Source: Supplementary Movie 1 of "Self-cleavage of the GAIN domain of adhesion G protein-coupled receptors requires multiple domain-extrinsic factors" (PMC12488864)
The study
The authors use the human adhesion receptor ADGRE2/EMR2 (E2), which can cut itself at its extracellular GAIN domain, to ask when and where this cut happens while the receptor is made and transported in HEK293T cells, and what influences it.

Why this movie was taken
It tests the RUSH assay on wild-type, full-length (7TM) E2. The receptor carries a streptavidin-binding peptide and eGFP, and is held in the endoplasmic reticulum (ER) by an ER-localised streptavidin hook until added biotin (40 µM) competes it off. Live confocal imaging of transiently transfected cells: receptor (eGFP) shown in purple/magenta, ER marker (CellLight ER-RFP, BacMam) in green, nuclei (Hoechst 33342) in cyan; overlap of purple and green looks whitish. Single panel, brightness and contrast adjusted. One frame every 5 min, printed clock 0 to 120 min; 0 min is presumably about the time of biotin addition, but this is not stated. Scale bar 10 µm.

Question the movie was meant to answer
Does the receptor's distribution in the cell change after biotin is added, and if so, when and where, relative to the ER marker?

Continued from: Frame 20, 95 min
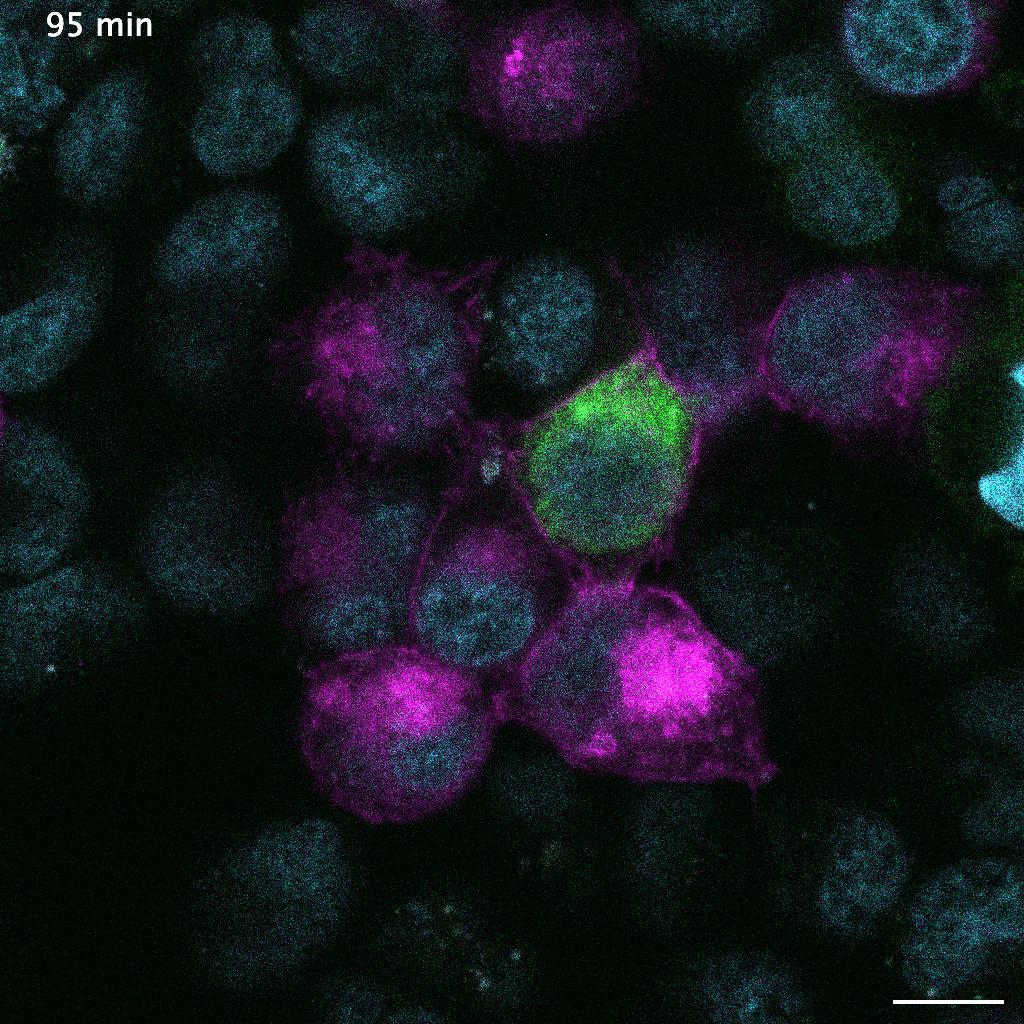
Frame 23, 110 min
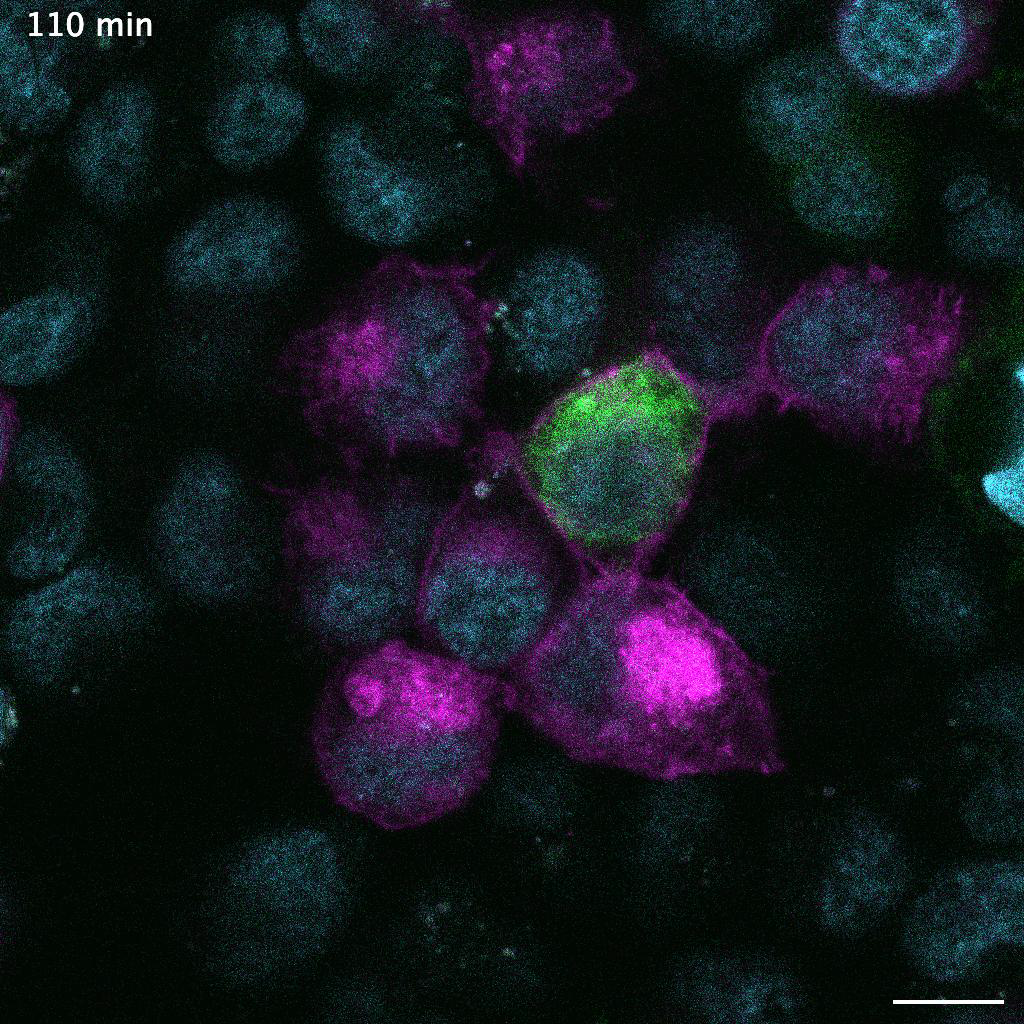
The system holds its late plateau: E2 remains mainly at the plasma membrane, while the pools left inside are reshaped more than emptied. The ER-RFP cell keeps a continuous E2 outline outside its ER, with no returning mesh overlap, so nothing suggests recapture by the hook. The right-flanking cell's juxtanuclear haze thins as E2 marks finger-like protrusions at its far margin, as expected for receptor spread over the surface. The left-flanking cell's central patch fades to 105 min, then brightens by 110 min, which could be recycled or newly made E2, or Golgi returning to focus.

The slow cell beyond the former process loses its brightest spot and by 110 min shows small ring-like bodies and a spiky margin. These may be late Golgi remnants or endosomes, although the cell has also changed shape and perhaps section.

In the brightest cell the ring near the lower margin dims at 100 min and is no longer distinct by 105 min, having fused, collapsed or left focus, while its dense mass persists. In the rounded cell beside it, the separate E2-bearing body that has sat next to the main pool since about 65–70 min becomes rounder and sharper, with a ring-like edge and a diameter of 3–4 µm by 110 min. It could be a swollen endosome, a membrane fold or a Golgi element; uptake is possible but untested here.

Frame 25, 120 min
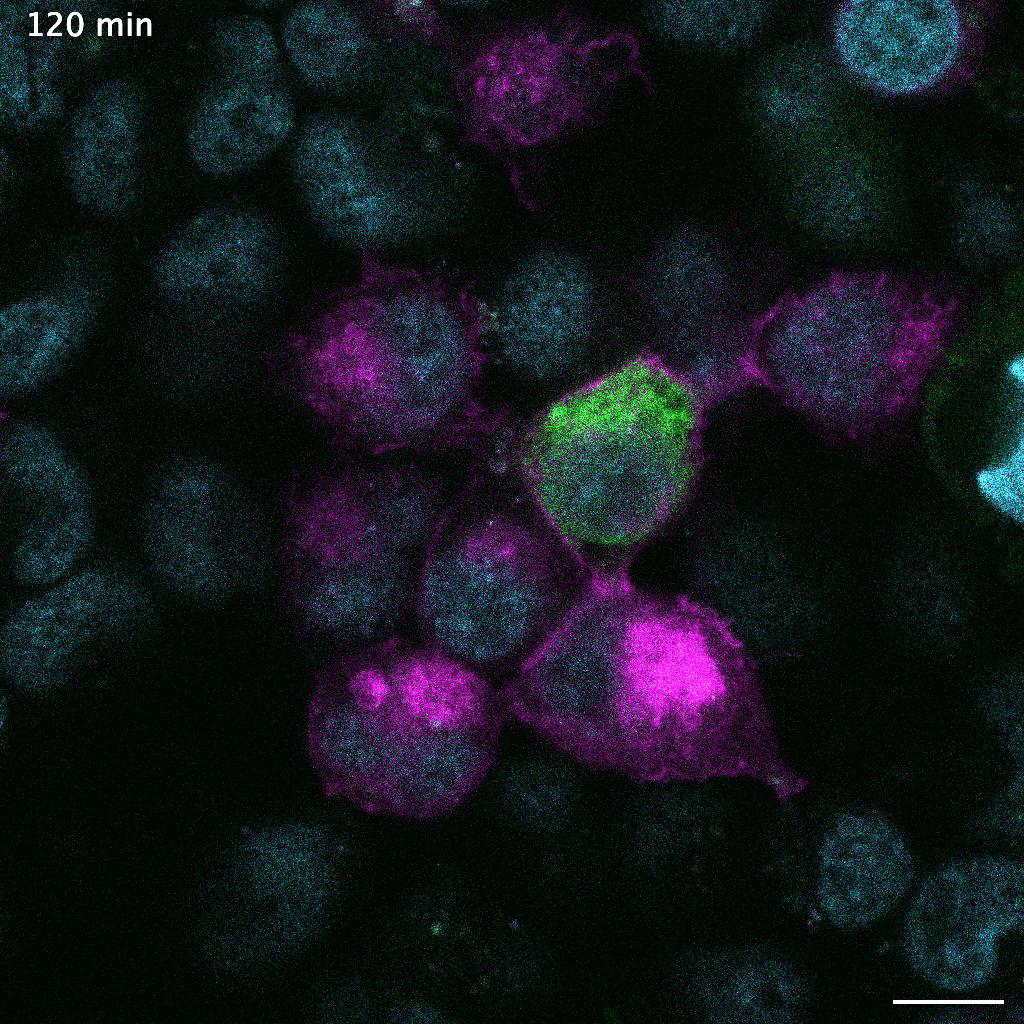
The system ends the movie in its late plateau: E2 stays at the cell surface, with no visible return to the ER pattern. The ER-RFP cell still carries E2 outside its ER, although the line is fainter and patchier along one flank. E2 concentrates where this cell meets the brightest one, probably because two folded membranes overlap there. The slow cell's ring-like bodies give way to a fine mesh as it extends long, thin E2-bearing processes, so surface receptor appears to follow membrane remodelling, although a shifted section could create the mesh.

The rounded cell's separate body changes from a ring with an off-centre hollow at 115 min to a more evenly filled form at 120 min without shrinking much, so a new section through the same uneven structure fits better than collapse. The brightest cell keeps its dense mass while extending a pointed tip. A weakly expressing neighbour still has a small juxtanuclear patch, perhaps newly made or recycling E2.

Overall, E2 left most of the ER pattern within about 5–20 min, with nuclear rims clearing over a further 15–20 min. It gathered in a Golgi-like pool and reached the surface from about 25–50 min, with uneven later clearance. Neither cleavage nor its location is visible here.

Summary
HEK293T cells held newly made E2 in the ER until biotin presumably freed it from the streptavidin hook. At 0 min E2 filled nuclear rims and cytoplasmic mesh, and overlapped ER-RFP almost throughout the elongated cell. By 5–10 min it was gathering beside nuclei, and by 20 min it formed dense bodies or ribbons while the mesh dimmed; in the double-labelled cell the nuclear rim cleared later, by about 35–40 min. This fits COPII export to the Golgi, although no Golgi marker was present. First plausible surface signal appeared at 25–35 min, became firmer by 45–50 min and was well established by 65 min, when E2 outlined the double-labelled cell outside its ER-RFP. E2-only strands between parting cells at 35–55 min support this. Most moderately expressing cells then lost their juxtanuclear pools gradually and unevenly, the slow cell beyond the process last. The brightest cell kept a dense mass to 120 min, which was larger at the end than at 40 min. From about 80 min E2 stayed at cell margins, with no return to the ER pattern. Late internal E2 could be Golgi remnants, new synthesis or endocytosed receptor.

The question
Yes, E2 redistributes, and the movie shows ER departure clearly. In the double-labelled cell, overlap at 0 min gives way by 10–20 min to juxtanuclear E2 with ER-RFP increasingly alone in the process, and by 50–65 min to a peripheral E2 line outside the ER. The later destinations are answered partly: Golgi identity rests here on shape and position, and surface delivery on outlines without a membrane marker. The paper's companion movie with a Golgi marker supports the Golgi step: in its double-labelled cell E2 builds up on the marker over 0–10 min and falls to a low plateau by about 65 min, as surface outlines form. Only one cell here convincingly carries both labels, and the 5-min interval blurs onset. The section also drifts steadily through the cell layer: most neighbouring nuclei blur out while at least one sharpens, so fading clusters and lost extensions are partly ambiguous. Without a no-biotin control or a stated addition time, biotin as the cause is inferred. Cleavage is not visible.

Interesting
First, juxtanuclear clearance varies far more than ER exit, and the brightest cell keeps its pool longest. Cells can respond unevenly to 40 µM biotin in this assay (HeLa cells, PMC12708715), but ER exit starts within 5–10 min in most E2 cells here, so a later step probably differs. Golgi export may saturate, synthesis may refill the pool, or the drifting section may reveal or hide it. The variation is clear, the cause uncertain. Cycloheximide, a Golgi marker, z-stacks and unsaturated imaging across expression levels would test it.

Second, several E2-expressing cells appear to lose extensions and become compact, including the double-labelled cell between 20 and 65 min and the lower-left cell. Section drift away from thin, flat extensions could produce some of this; the strands left between parting cells favour at least some real retraction. Surface E2 might signal to the cytoskeleton: a different receptor, GPR55, rounds HEK293 cells through RhoA when activated (PMC9504244). However, the best-supported mammalian coupling of E2 is to Gα16, and full-length E2 slows HEK293T growth over days (PMC6976652), so transfection stress or phototoxicity is equally possible. Confidence is low. Identically imaged no-biotin cells, signalling-deficient E2, a RhoA reporter and z-stacks would separate these.

Third, the two brightest lower cells contain long-lived E2-bearing bodies: a ring 2–3 µm across, seen from about 60 to 100 min, and a 3–4 µm body, partly ring-like, that persists from about 65–70 min to the end. They could be endocytic vacuoles, membrane folds or Golgi elements. Confidence in their identity is low. Surface-labelled E2, endosome markers and z-stacks would decide.

